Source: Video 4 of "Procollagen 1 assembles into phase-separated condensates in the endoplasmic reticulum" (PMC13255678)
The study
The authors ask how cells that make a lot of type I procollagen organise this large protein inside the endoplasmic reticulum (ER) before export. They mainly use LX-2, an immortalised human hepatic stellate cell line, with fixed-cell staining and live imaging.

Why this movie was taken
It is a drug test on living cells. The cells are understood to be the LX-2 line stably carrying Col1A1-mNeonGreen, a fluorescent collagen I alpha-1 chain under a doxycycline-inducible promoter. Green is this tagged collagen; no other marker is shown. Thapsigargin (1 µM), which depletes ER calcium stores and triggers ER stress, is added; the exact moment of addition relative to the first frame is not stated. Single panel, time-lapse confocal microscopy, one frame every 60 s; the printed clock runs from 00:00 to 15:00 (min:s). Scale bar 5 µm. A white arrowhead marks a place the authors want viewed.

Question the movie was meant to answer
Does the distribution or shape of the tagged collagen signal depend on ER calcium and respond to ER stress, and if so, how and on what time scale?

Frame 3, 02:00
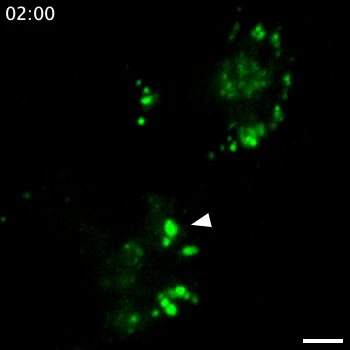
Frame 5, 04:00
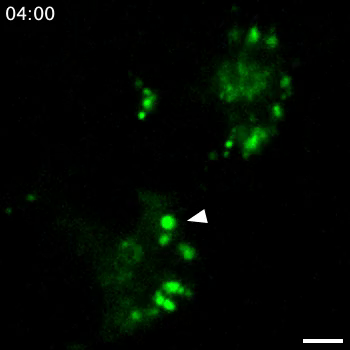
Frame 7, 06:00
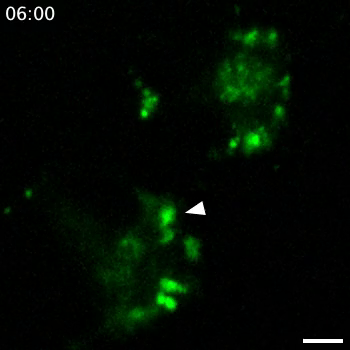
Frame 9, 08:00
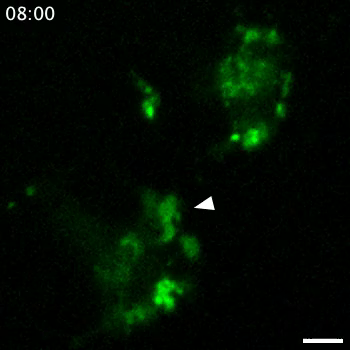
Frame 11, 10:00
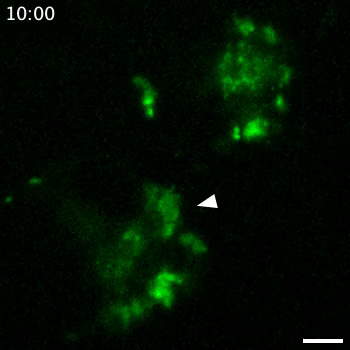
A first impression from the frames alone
Rounding comes before dispersal, and the smaller neighbour turns comma-shaped first. Seen: a lobed pool becomes oval, then almost circular at 04:00, stretches at 05:00, frays at 06:00 and loses its core by 08:00. The small neighbour curves into a comma at 06:00-07:00 before blending into the patch by 10:00. Established: SERCA block depletes luminal calcium over minutes. Inference: the pool may first become more fluid or swell, then fall below the cohesion it needs to stay together. A round pool is also ordinary in untreated cells, so the sequence may be coincidence in a single example.

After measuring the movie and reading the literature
Collagen blob rounds, as untreated blobs do
One blob of tagged collagen becomes nearly circular before it spreads out in a thapsigargin-treated cell, but 22 of 23 elongated blobs followed in movies without the drug also became round at some point, so the rounding is not evidence of a first step of the drug effect.

What cannot be tested comes first. There is one thapsigargin movie, no vehicle movie, no marked time of drug addition, no volume imaging and no calcium sensor. The cause of the round stage is therefore untested, and the question is only whether rounding exceeds what collagen bodies do anyway.

The tagged collagen sits in bright bodies that behave like liquid drops in the ER. The arrowhead pool goes from aspect ratio 1.48 to 1.03 between 00:00 and 04:00, stretches to 1.66 one minute later, then widens and loses its core. The circular outline holds at grey levels 130-240, so clipping did not make it. The neighbour's comma, at 06:00-07:00, follows the main pool's stretching and is not first. The pool's area stays at 136-148 px in frames 3-7, so no swelling is seen in this plane.

Rounding is not confined to that pool. Of 7 pools in 2 cells, 4 reach aspect ratio 1.34 or less by frame 7 and a fifth by frame 8; two do not round as whole bodies before merging. That weakens 'one coincidence'. But it is no excess. Of 23 elongated tracks in drug-free movies, 22 became that round at one of seven later time points and 13 lengthened again. The comparison is loose, because sampling is faster, many bodies are smaller and some tracks overlap. Single events agree: in Video 1 a pair passes from 3.47 to 1.02 in 32 s and to 1.41 two seconds later, with arcs and commas on the way. Fig. 1 shows a drug-free arc during fusion.

Fig. 2I shows this pool, starts at the round stage, labels it 0 min and draws the thapsigargin arrow after it. By eye that panel is movie clock 04:00. If literal, the rounding preceded the drug. The labels are not dependable, though: panels marked 2, 3, 5, 7 and 8 min match 05:00, 06:00, 07:00, 08:00 and 12:00. Puncta merge before 04:00, so earlier drug action is possible.

The paper already reports loss of spherical shape and dispersal within minutes, and drug-free fusion and fission. The nearest other paper opened, on PDIA6 condensates, shows dissolution by thapsigargin. What is left as new is the lobed-to-round step, which appears ordinary (inference). Faster merging of packed puncta under drug is not excluded, but peak counts fall in 3 of 3 clusters here and in 2 of 2 drug-free clusters, so it is unsupported. Volume imaging with a marked addition time and a vehicle control would decide.

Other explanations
1. Drug-caused softening or swelling before cohesion is lost (first reader), about 8%. For: A rounds over frames 3-5, then spreads; 4-5 of 7 pools reach a rounder shape first. Against: flat area, scattered timing, no excess over drug-free tracks; ER calcium depletion slows PDI1A and calreticulin (PMC4316587), and PDIA1 and calreticulin are enriched in these bodies.
2. Drug-enhanced coalescence of packed puncta before spreading, about 10%. For: peak counts fall in 3 of 3 clusters here (3 to 1, about 5 to 2, 6 to 2). Against: counts also fall in 2 of 2 drug-free Video 5 clusters (11 to 8 and 6 to 2, with fading and part of the rosette leaving the crop in the pictures); the count here is not steady; blur lowers it; Video 1 pairs fuse without drug. By eye the packed bodies of Video 2 remain mostly separate over 2:40.
3. Focus drift or rotation makes a lobed body look round, about 7% as sole cause. For: small puncta blur by frame 4; single plane. Against: A is sharp at frame 5 and pools peak at different times.
4. Clipping rounds the outline: rejected.

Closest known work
PMC13255678 (opened; nearest): same movie; loss of spherical shape, dispersal, and drug-free fusion and fission are reported. Left as new: only the lobed-to-round step before 04:00, which drug-free bodies also show.
PMC12431857, Leder 2025 (opened passages): PDIA6 condensates in the ER fuse, split and dissolve within 1 h of thapsigargin, reversibly. Different protein; no rounding-first step in the passages read.
PMC11733949 (opened passages): condensates near dissolution may swell first or only shrink. Test tube, not ER.
PMC4316587 (opened passages): ER calcium depletion slows PDI1A about 2.5-fold and calreticulin about two-fold. Not condensates.
PMC8486381 (title and opening only): Akita proinsulin puncta behave as condensates; not a calcium test.

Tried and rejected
Integrated signal as a swelling test: rejected, peaks clipped and display scale changing. Share of lower-cell signal outside the bright pools rises 0.18 to 0.53, but early black-level clipping could produce much of it. Fixed-box peak counts were spoiled by drift; moving boxes replace them. First shape script failed on tiny regions and was rerun. An earlier draft called the Video 5 bead cluster a contrast to the drug movie; its own counts (11 to 8, and 6 to 2 in the rosette) do not support that. Fig. 2I matching is by eye. A search for rounding before dissolution returned no live-ER report; ten searches were not exhausted, so absence in print is not claimed.

